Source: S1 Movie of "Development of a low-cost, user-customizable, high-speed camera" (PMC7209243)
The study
The authors build a standalone monochrome camera from a CMOS image sensor and off-the-shelf electronics, compare it with commercial cameras, and try it on several subjects, including adult C. elegans under the microscope.

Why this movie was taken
It is one of a set of recordings of nematode behaviours and age-associated markers. This one was taken for pharyngeal pumping (feeding movements), a marker that is usually scored by hand. It is a single greyscale panel in transmitted light, with no fluorescent marker. The paper names a Zeiss Nomarski microscope and a Leica stereomicroscope; the relief look suggests Nomarski, but the instrument is not stated for this movie. Strain (wild type N2 is likely), age, magnification and mounting are not given. It was recorded at 100 fps and slowed to 30 fps. The file has 814 frames, of which only about half seem distinct, so the exact real time per file frame is uncertain. No clock or scale bar is visible in the frames supplied; adults are about 1 mm long.

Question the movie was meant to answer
What movements of the animal, including any feeding movements of the pharynx, can be followed at this frame rate, and how do they change over time?

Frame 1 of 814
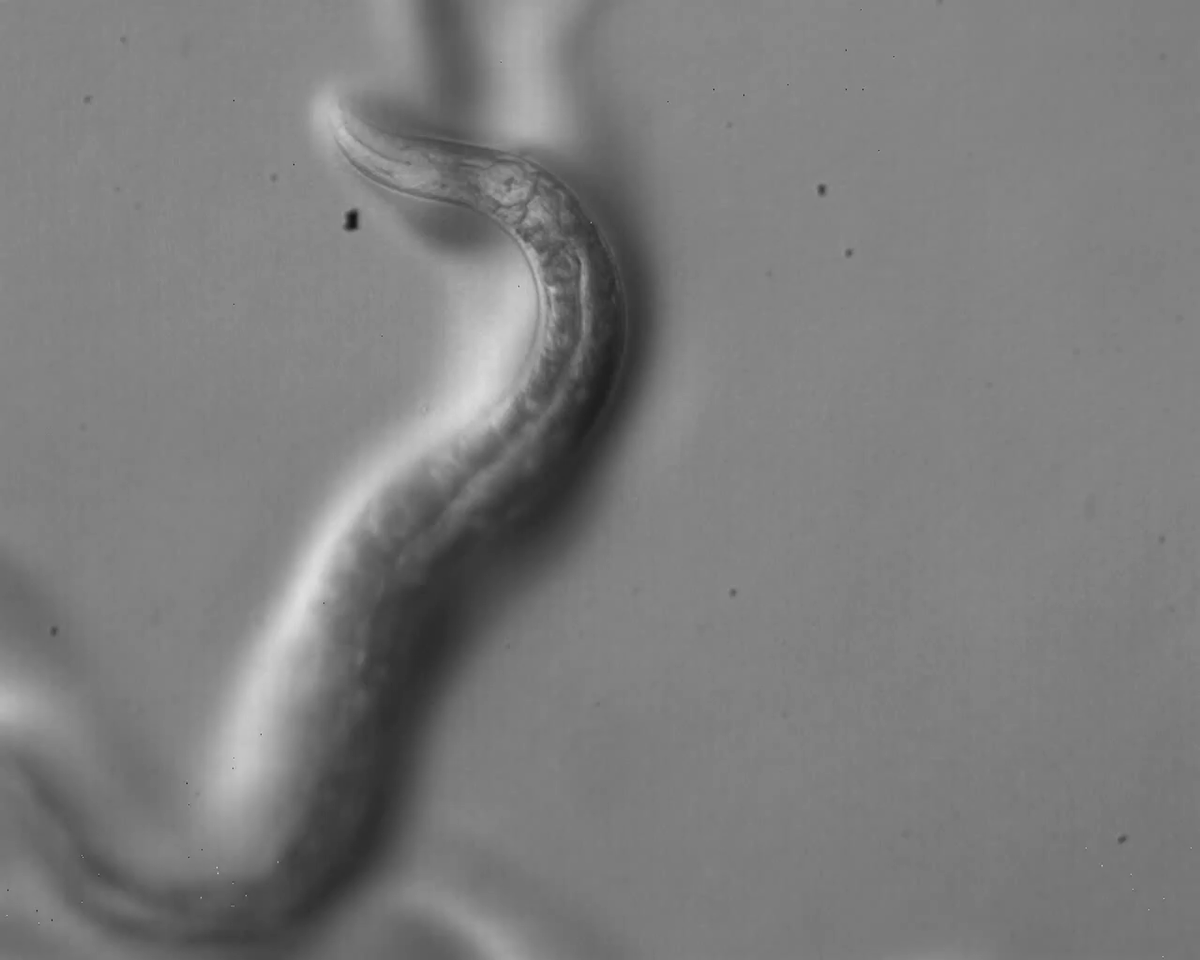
The subject is the nematode C. elegans and its two muscle systems: the body wall, which moves the animal, and the pharynx, which feeds it. The end in focus is most likely the head. A rounded body about two body widths behind the tip fits the pharynx's terminal bulb, which houses the grinder, and behind it granular intestine flanks a pale line that is probably the gut lumen.

In other work, pharyngeal muscle contracts radially to open the lumen and draw in bacteria, then relaxes to expel liquid and trap the food, while the grinder crushes it. Well-fed adults on food pump about three to five times a second, and the rate falls with age, so 100 fps should resolve single pumps. Locomotion comes from dorsal and ventral body-wall muscles contracting in alternation against a pressurised, elastic cuticle.

Here the worm holds an S-shaped posture, sharply bent just behind the presumed bulb and bent again farther back, as expected if muscle on opposite sides is shortened at different points along the body. Direction and speed cannot be read from one frame, nor can pumping. The nose and the rear body lie outside the focal plane, so the bulb region is the best place to look for feeding movements.

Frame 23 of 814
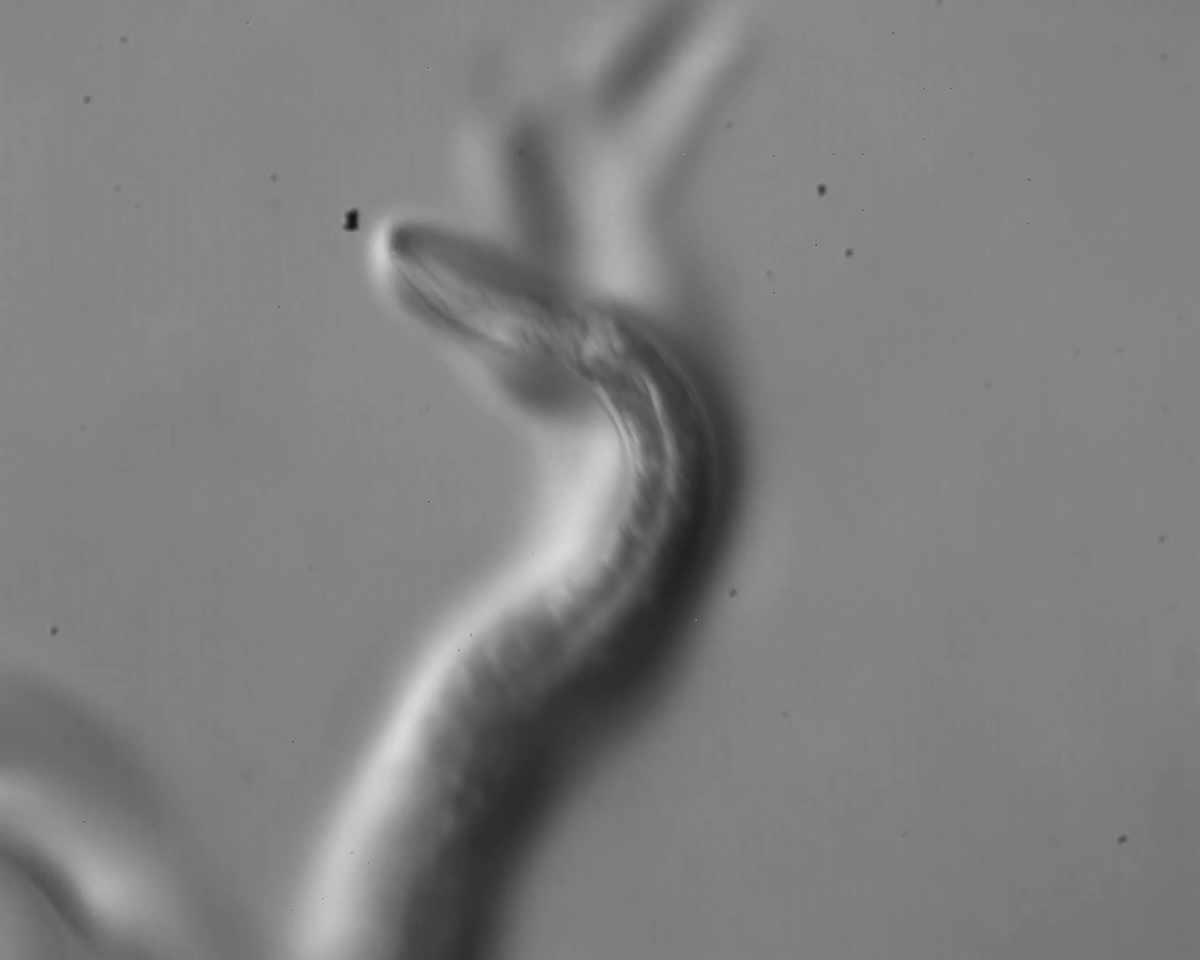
The worm is crawling forward, slowly and head first, along its own S-shaped path. In the first half the blurred, structureless bands beside it, probably furrows in the surface, stay fixed, yet the granular intestine slides along both bends by about a third of a body width while the flanks of the body stay in place. Body-wall contraction is therefore probably passing tailward, holding each bend still relative to the ground.

The nose reaches forward with this advance and swings slightly away from the concave side of the neck, so that the once-curled head is straighter by the end. Small changes in the balance of dorsal and ventral head muscle, much as in foraging, probably add to the crawling movement, although the shift in focus makes their size uncertain.

The larger displacement, which begins about halfway through, is mostly passive: worm and furrows shift together, as when the stage is moved. The stationary specks belong to the optics and cannot serve as ground.

The dark spot at the centre of the terminal bulb, probably the grinder, changes only slightly while sharp, then blurs as the nose comes into better focus. This span is no longer than about one normal pumping cycle, so it does not show that feeding has stopped.

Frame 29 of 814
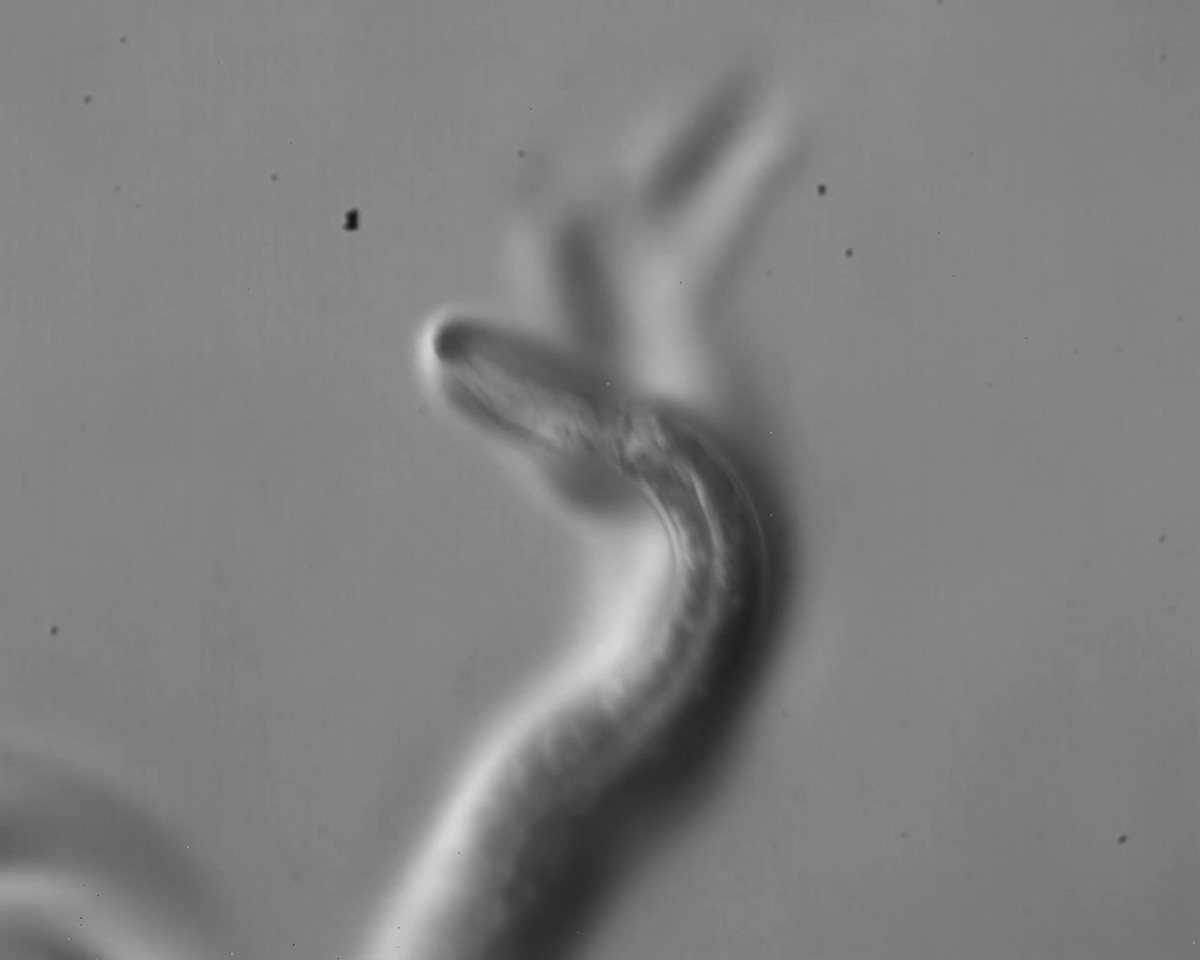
The worm's posture does not visibly change. The head angle, the sharp bend behind the presumed bulb and the reverse bend farther back all keep their shape while the animal is carried across the field. The furrows beside it travel almost equally, so nearly all of this is the stage being moved. Within its outline the intestine slides forward by less than a tenth of a body width, so slow head-first crawling probably continues beneath the passive motion. The small head adjustment seen earlier has not visibly continued.

The paired pale lines of the presumed gut lumen and the flanking granular tissue keep their spacing, giving no sign of squeezing or peristalsis. The blurred bulb region shows no scorable grinder stroke. Six file frames probably span only about 0.03–0.06 s, a fraction of a normal pump cycle and far less than a crawling undulation, so this stillness is expected even in an active, feeding worm.

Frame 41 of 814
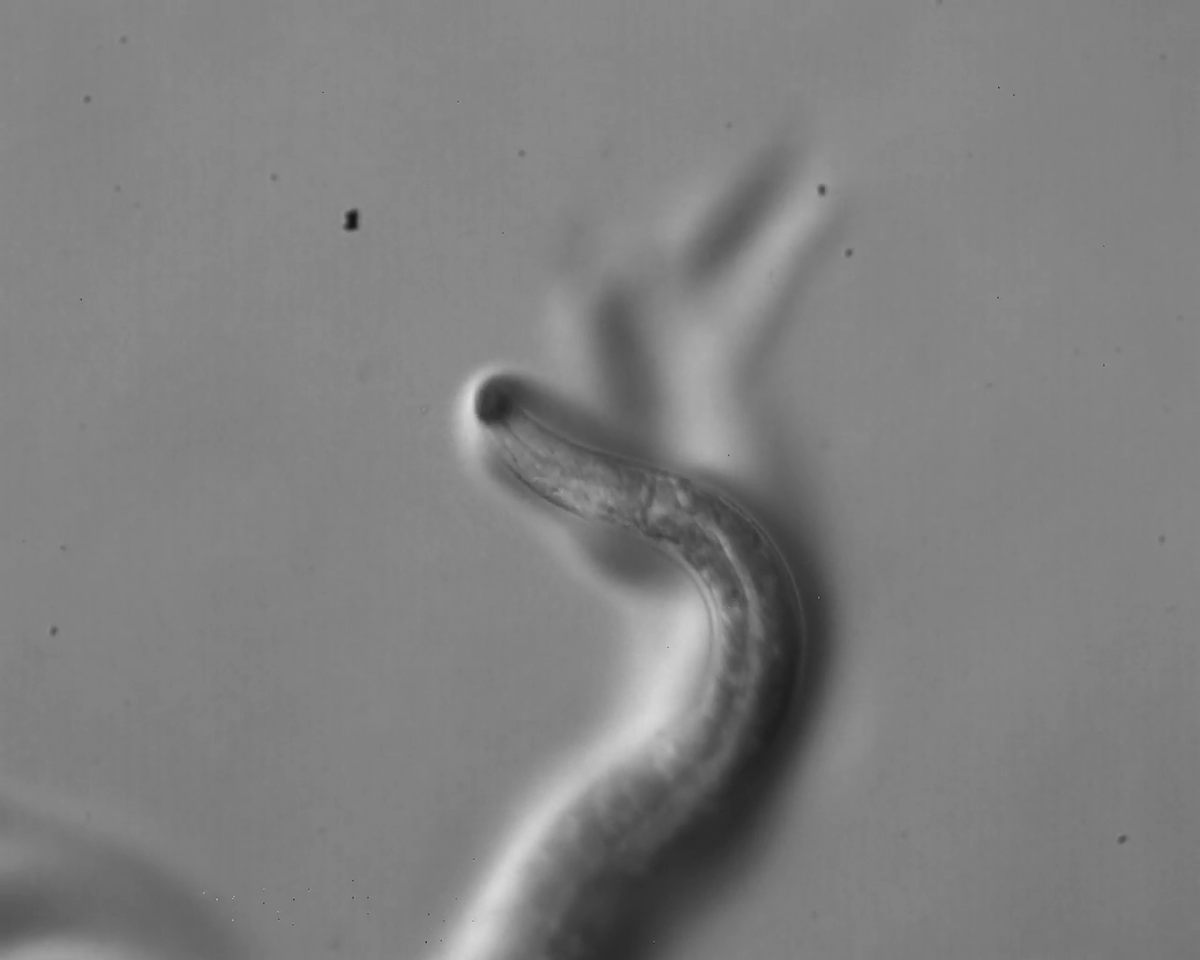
The worm keeps creeping forward along its own path while the stage carries it. Relative to the furrows, the bulb and the intestine advance by about a quarter of a body width, each following the local direction of the body, while the neck bend and reverse bend hold almost still. Body-wall contraction is therefore probably still passing tailward. The larger drift is uneven, slowing partway and then speeding up, and the furrows share it, as a hand-moved stage would produce. The head looks a little more curved at the end, which could be a small foraging adjustment or the changing focus.

The sharper focus now shows a boundary across the body just behind the presumed bulb, with the pale line running back from it between granular tissue. This fits the junction of pharynx and intestine and strengthens the reading of this end as the head. Brightness changes there accompany the refocusing, with no repeatable open-and-close stroke, so no pump can be scored. About 0.06–0.12 s is less than one typical pumping cycle, so feeding remains undecided.

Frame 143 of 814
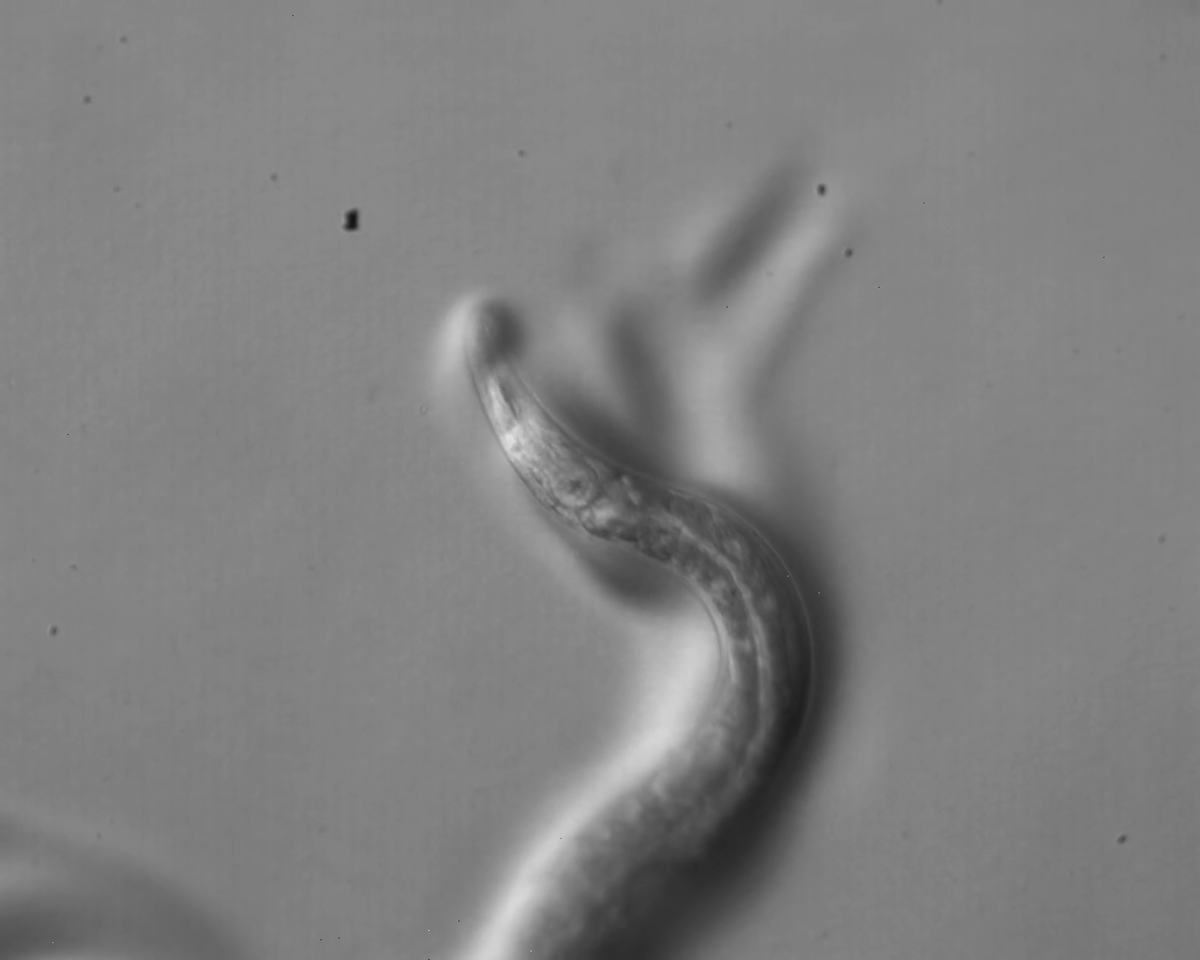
The worm is feeding: the terminal bulb begins to show repeated grinder strokes. As the bulb sharpens, a dark spot at its centre widens and darkens, then shrinks, about five times at intervals of roughly 20 file frames. Each opening carries it slightly toward the head and each closing returns it toward the intestine. Tissue around it does not share this rhythm. In other work, contraction of the pharyngeal muscle rotates the grinder's three toothed plates, rupturing bacteria (PMC7239488). At 10 ms per file frame this is about five strokes a second, as in feeding adults.

The nose swings quickly away from the concave side of the neck at first, then more slowly, until the head is curving opposite to the neck bend. Head muscles on the newly concave side are probably shortening while those opposite relax. This could be a foraging sweep or the start of the next forward bending wave.

The worm also keeps creeping forward. Against the furrows, the pharynx–intestine junction advances by about three quarters of a body width. The neck bend itself stays almost in place, as expected when a crawling worm slides along its own track, head first.

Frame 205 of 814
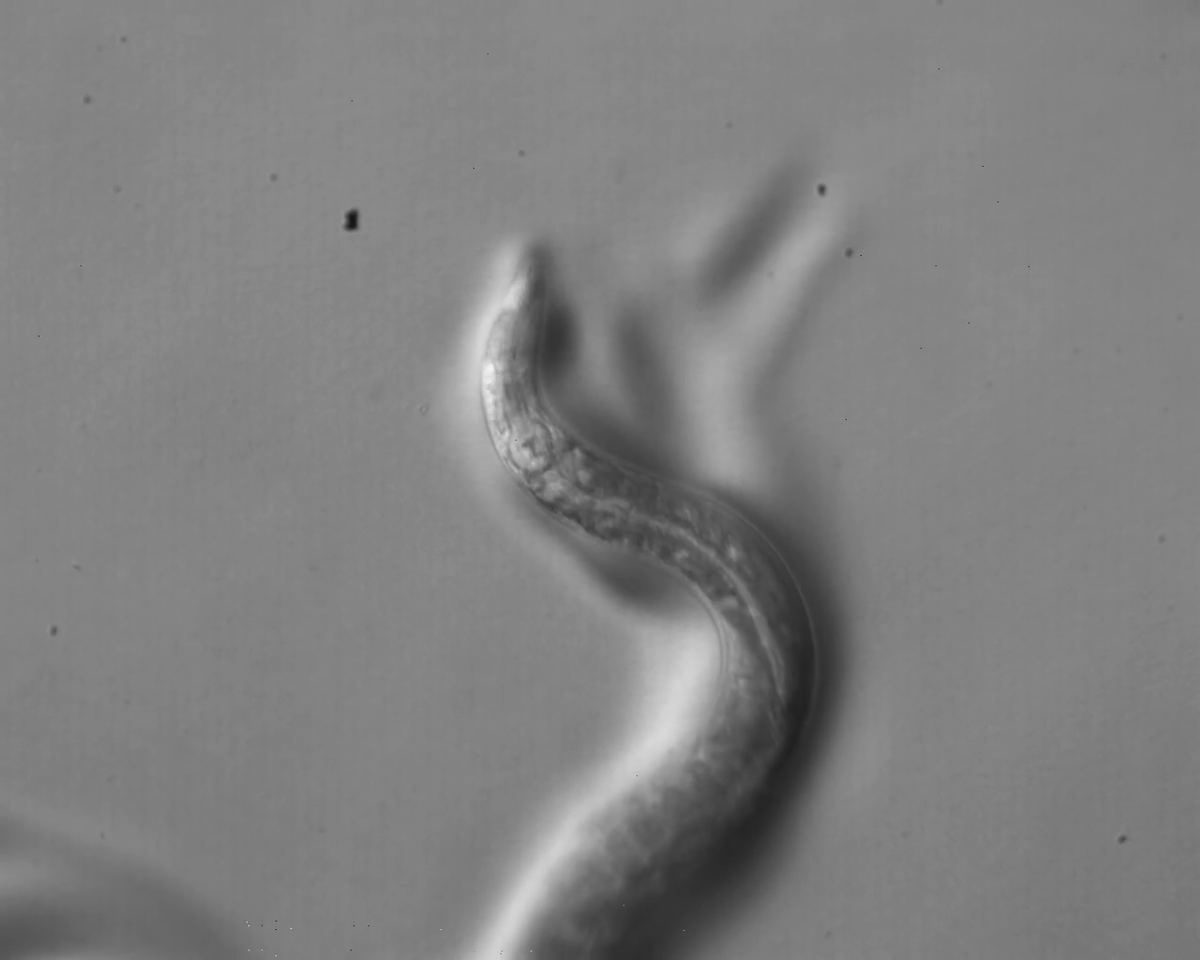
The worm keeps pumping while it crawls forward. The terminal bulb is now a sharp circle, and the opening at its centre, the grinder's lumen, widens into a dark triangle and closes again four times, about 18–20 file frames apart. Three pharyngeal muscle sectors pulling outward would give such a triangle. The strokes stay regular as the animal moves, so the pharynx and the body wall work at the same time on separate rhythms.

The terminal bulb and the pharynx–intestine junction move about two thirds of a body width farther out of the neck bend while the bend and the furrows stay almost in place. This supports the forward-crawling reading. Rather more of the advance comes in the first half.

As it advances, the head curls more strongly opposite to the neck bend, briefly holds that curl, then quickly straightens at the tip and reaches forward near the end. Head muscles on the concave side probably shorten and then relax as the opposite muscles pull. The anterior curve behind the nose remains, so the fast tip movement looks like foraging superimposed on a slower bending wave, though tilt out of focus may exaggerate it.

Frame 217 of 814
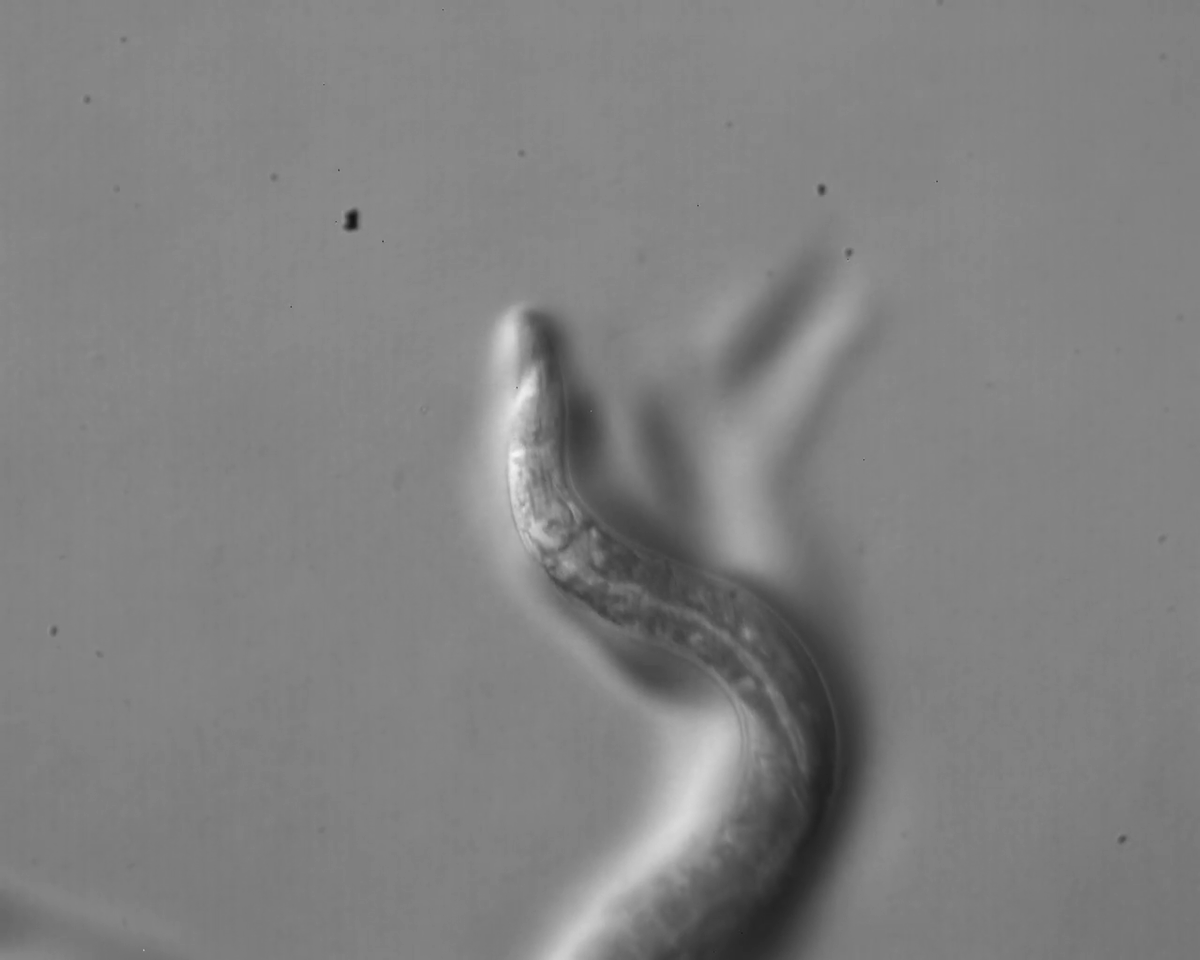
The worm continues to straighten its head, while the body behind the pharynx mostly holds its posture. Measured against the terminal bulb, the nose moves forward and away from the concave side of the head, so the curl opens gradually. Head muscles on the concave side are probably relaxing while those opposite pull, completing the reach that began in the last interval. The nose is still out of focus, so tilt may account for part of the change.

Most of the displacement is again passive: the neck bend and the furrows travel together, as when the stage is moved to follow the animal. The bulb gains less than a tenth of a body width on those furrows, so any forward crawling has become slow.

After a brief blur, the pharynx–intestine junction is sharp, and lengthwise lines appear just ahead of the bulb, probably the isthmus and tissue around it. Twelve file frames are only about half of one stroke at the rhythm just seen, so the lack of a complete grinder stroke here is no sign of a pause in feeding.

